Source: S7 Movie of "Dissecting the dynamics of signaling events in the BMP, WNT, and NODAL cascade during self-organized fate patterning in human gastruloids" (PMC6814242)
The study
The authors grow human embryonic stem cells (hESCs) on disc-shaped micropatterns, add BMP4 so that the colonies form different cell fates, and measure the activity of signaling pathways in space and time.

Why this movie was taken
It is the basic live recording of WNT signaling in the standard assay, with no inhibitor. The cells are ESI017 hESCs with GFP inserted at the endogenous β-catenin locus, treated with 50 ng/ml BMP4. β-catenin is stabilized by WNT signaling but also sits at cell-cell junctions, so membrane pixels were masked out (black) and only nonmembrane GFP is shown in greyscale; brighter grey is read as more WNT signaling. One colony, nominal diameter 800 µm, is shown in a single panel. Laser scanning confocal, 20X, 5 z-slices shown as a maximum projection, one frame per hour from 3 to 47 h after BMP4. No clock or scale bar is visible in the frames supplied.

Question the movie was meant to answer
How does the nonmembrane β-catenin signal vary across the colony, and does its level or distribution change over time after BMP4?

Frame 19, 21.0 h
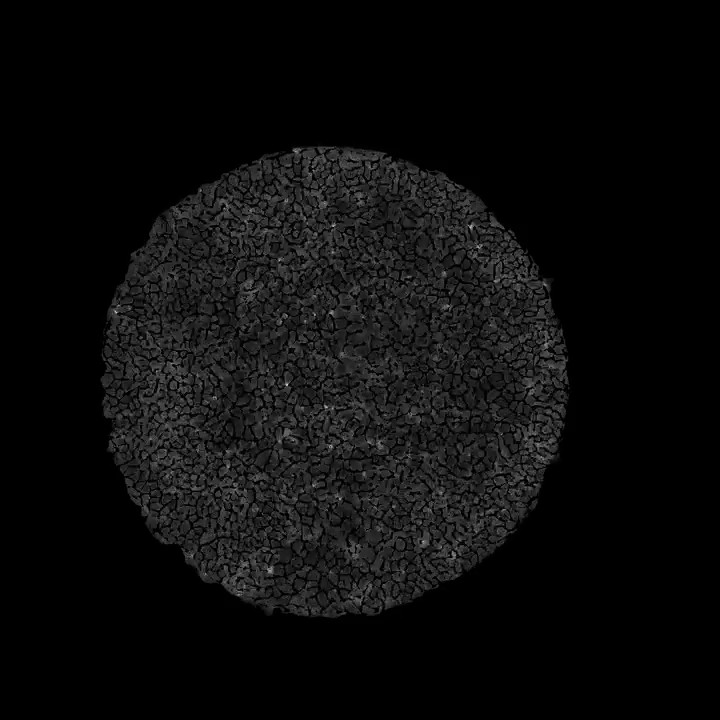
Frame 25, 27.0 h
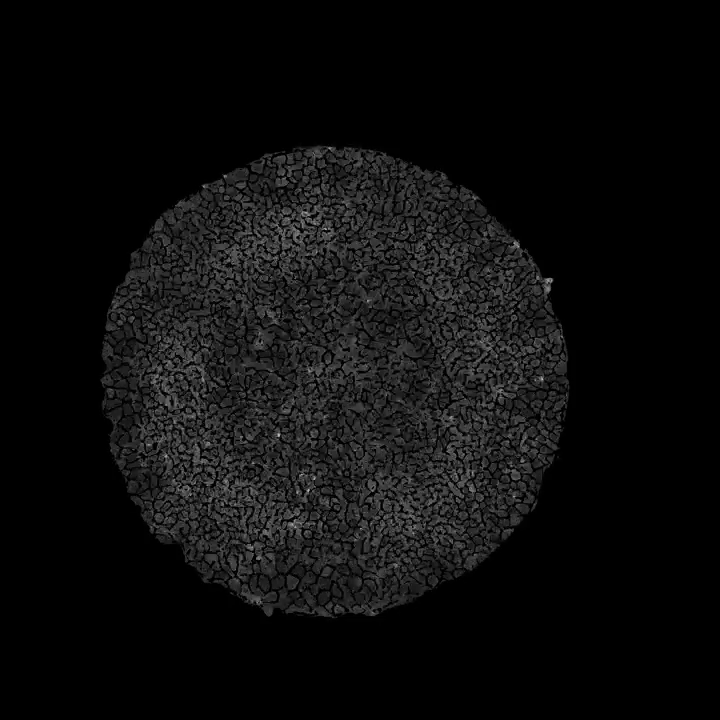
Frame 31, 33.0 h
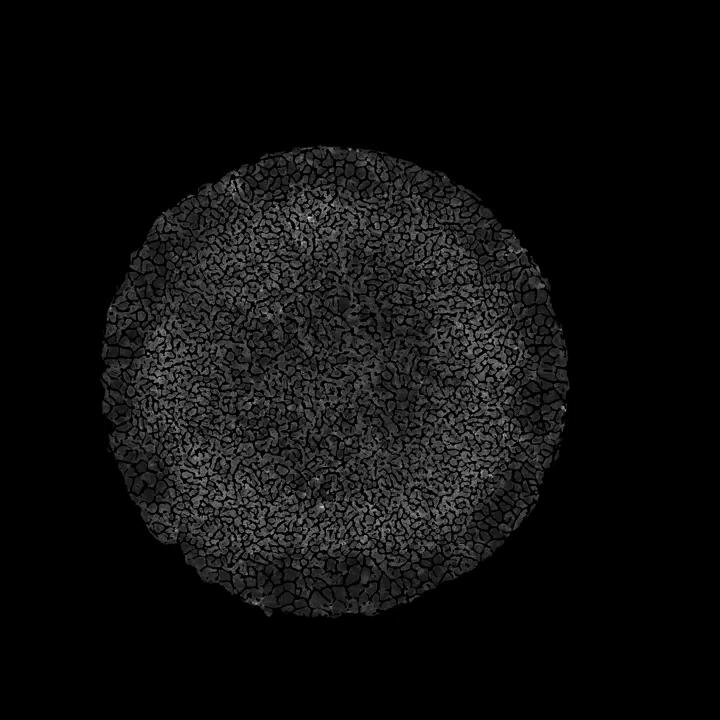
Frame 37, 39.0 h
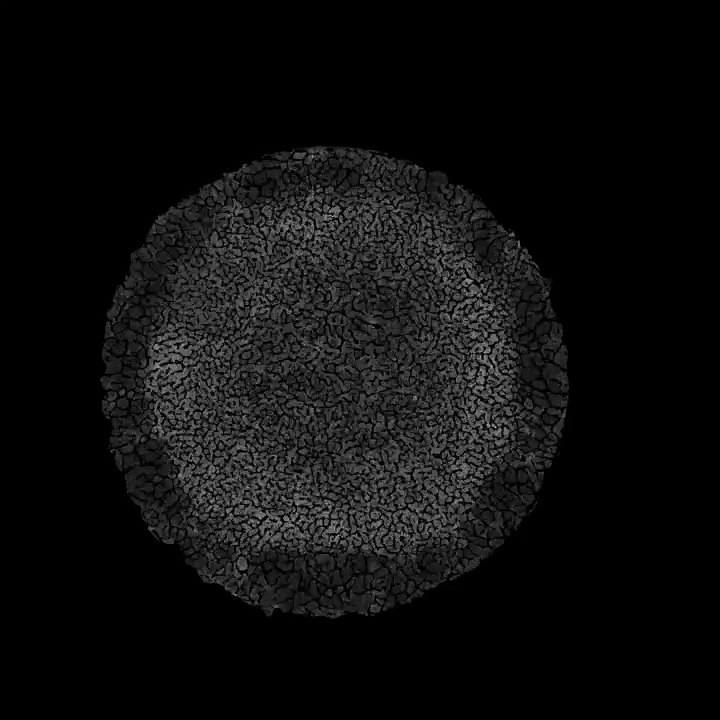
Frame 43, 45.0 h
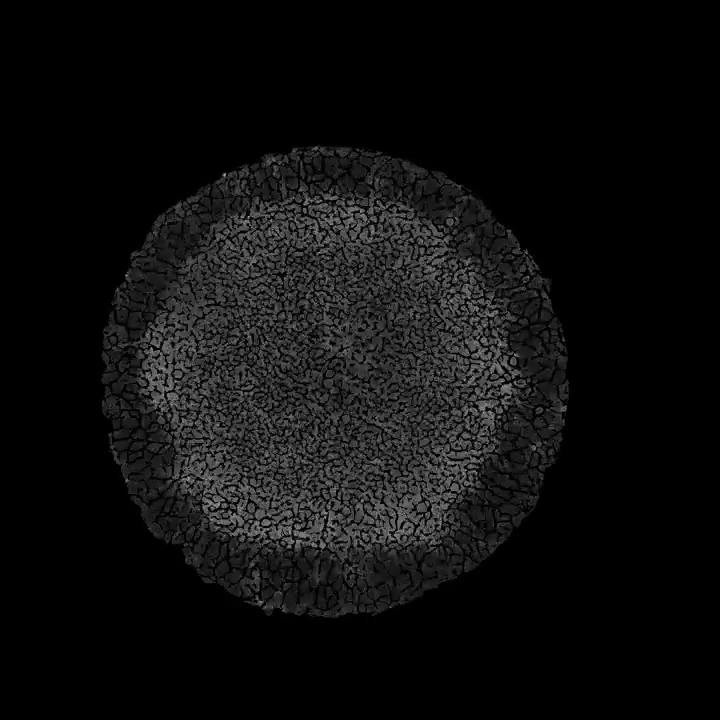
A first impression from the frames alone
Rim appears as separate patches that merge. Frames: around 29-31 h, groups of several dim, broad cells appear at the right margin with brighter, smaller cells between them. They join into a more continuous belt over the following hours. A smooth radial threshold would predict a more uniform belt at once. Inference: neighbouring cells may switch together, through local density, contact signaling or shared ancestry. Uneven flattening or focus could give the same look.

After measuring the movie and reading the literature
Dim colony rim forms as patches, then closes
In a BMP4-treated human stem cell colony the dim outer rim first shows as separate groups of broad cells that join over about ten hours, but a test pattern of ordinary unevenness fading at one shared rate gives as many patches, so the movie does not show that neighbouring cells switch together.

What cannot be tested here comes first: there are no cell tracks, lineage labels, fate marker or separate z-slices, so the cause of the patches is untested. One test that could be run came out against a special process. If the uneven pattern already present at 21-24 h simply fades at one shared rate, it gives 10 dim arcs around the rim, against 9 observed; the neighbouring ring's pattern gives 7.

The observation itself holds. Groups of broad, dim cells lie on the right flank at 29-31 h with small bright cells between, and a near-continuous belt follows by 37-39 h. By a fixed cutoff the dim share of the rim rises from 6% at 29 h to 85% at 45 h, while arcs go from two to seven and back to four. By a rim-to-ring ratio the belt peaks at nine arcs near 28 h and closes by 41 h, so timing depends on the cutoff.

Some measurements go beyond a uniform fade, in this colony only. The pattern at 31 h is little predicted by 23 h. A second intensity population appears in the rim from 32 h and not in ring or centre. Neighbour correlation at 15-40 um rises from 0.17 at 29 h to 0.35 at 32 h. But it was already 0.24 at 23 h, before the belt, and clustering also exists elsewhere in the colony. Dim cells are thus more clustered than shuffled cells, yet this does not show that neighbours switch together.

Separate arcs occur in four of four other BMP4 movies; one of the four closes fully. Rim variation in three of these is no higher than elsewhere. The one BMP-blocked colony has no late dim rim.

Dim areas hold larger, sparser cells, but cell counts at 20-24 h and early bare gaps do not predict where dimming occurs. Flattening may accompany the change and not cause it, which is inference. Sorting is another possibility, since the paper shows pre-differentiated CDX2+ cells sorting from stem cells in mixed culture.

The paper averages over angle, although its endpoint images show scalloped BRA rings and dark rim pockets and uneven CDX2. Edge-first bands and single-cell differences in BMP history are known. What remains new is the angular timing, in five BMP4 colonies. Asynchronous, graded, BMP-dependent change is the likeliest reading, about 65%; neighbour coordination is possible, about 10%.

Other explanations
1. Uniform fade over existing unevenness, no asynchronous switch, about 15%: for, null arc counts match; against, new pattern after 23 h, rim-only bimodality in main. 2. Neighbours switching together by contact or shared ancestry, about 10%: for, transient rise of 15-40 um correlation (0.17 at 29 h to 0.35 at 32 h); against, 0.24 already at 23 h and no lineage data. 3. Sorting of already changed cells into groups, about 5%: S5A shows pre-differentiated CDX2+ cells mixed with hESCs sorting (similarity index about 0.3 to 0.67 in 23 h); untested in the rim. 4. Earlier density as sole cause, included in the 65% as a possible contributor: density matches dimness at 35-38 h (rho 0.58) but 20-24 h count does not predict it (0.01), and early bare-gap duration does not predict onset (-0.04) or width (-0.02); area at 25-28 h gives -0.33, uncorrected p 0.04. 5. Focus or projection alone, about 5%: flat cells carry less out-of-focus and leftover membrane light, so dimness may be exaggerated; against, crisp outlines and persistence for hours, no saturation.

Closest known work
Nearest opened: the source itself, PMC6814242: same rim decline as radial averages and the uneven endpoint rims. New here is only the angular timing and its null test. PMC4585749 (opened in passages): BMP4-treated hESC colonies form an edge band of AP2alpha-positive cells arising at the edge; same edge-first band, no beta-catenin, no patch merging in the passages read. PMC10874454 (opened in passages): BMP-history differences predict a bimodal amnion-like or pluripotent fate in single cells; consistent with asynchronous switching, but no rim patches. PMC8789905 (abstract only): short-range Nodal relay, a different signal. A BMP4 community-effect paper recalled from memory was not found.

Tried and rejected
Arc count as evidence for a special process: matched by nulls in main. Early bare glass and early cell count as predictors: no correlation. Mean-intensity cutoff in other movies: almost no dim arcs found in S12, S14, S15 (dim fraction at most 0.10 after 23 h) although dim groups are visible; residual membrane light and overall brightening are the probable reason, so it was replaced by the lower-quartile rim/ring ratio, a choice made after seeing the first result. Rim CV excess over other zones: not general (S12, S14, S15 stay similar to ring or centre). Raw-scale bimodality was already weakly favoured at 20-23 h (17-19), hence the log-scale retest. S9 early ratios are corrupted by bare glass. Regular angular spacing: power spread over modes, one colony, not pursued.

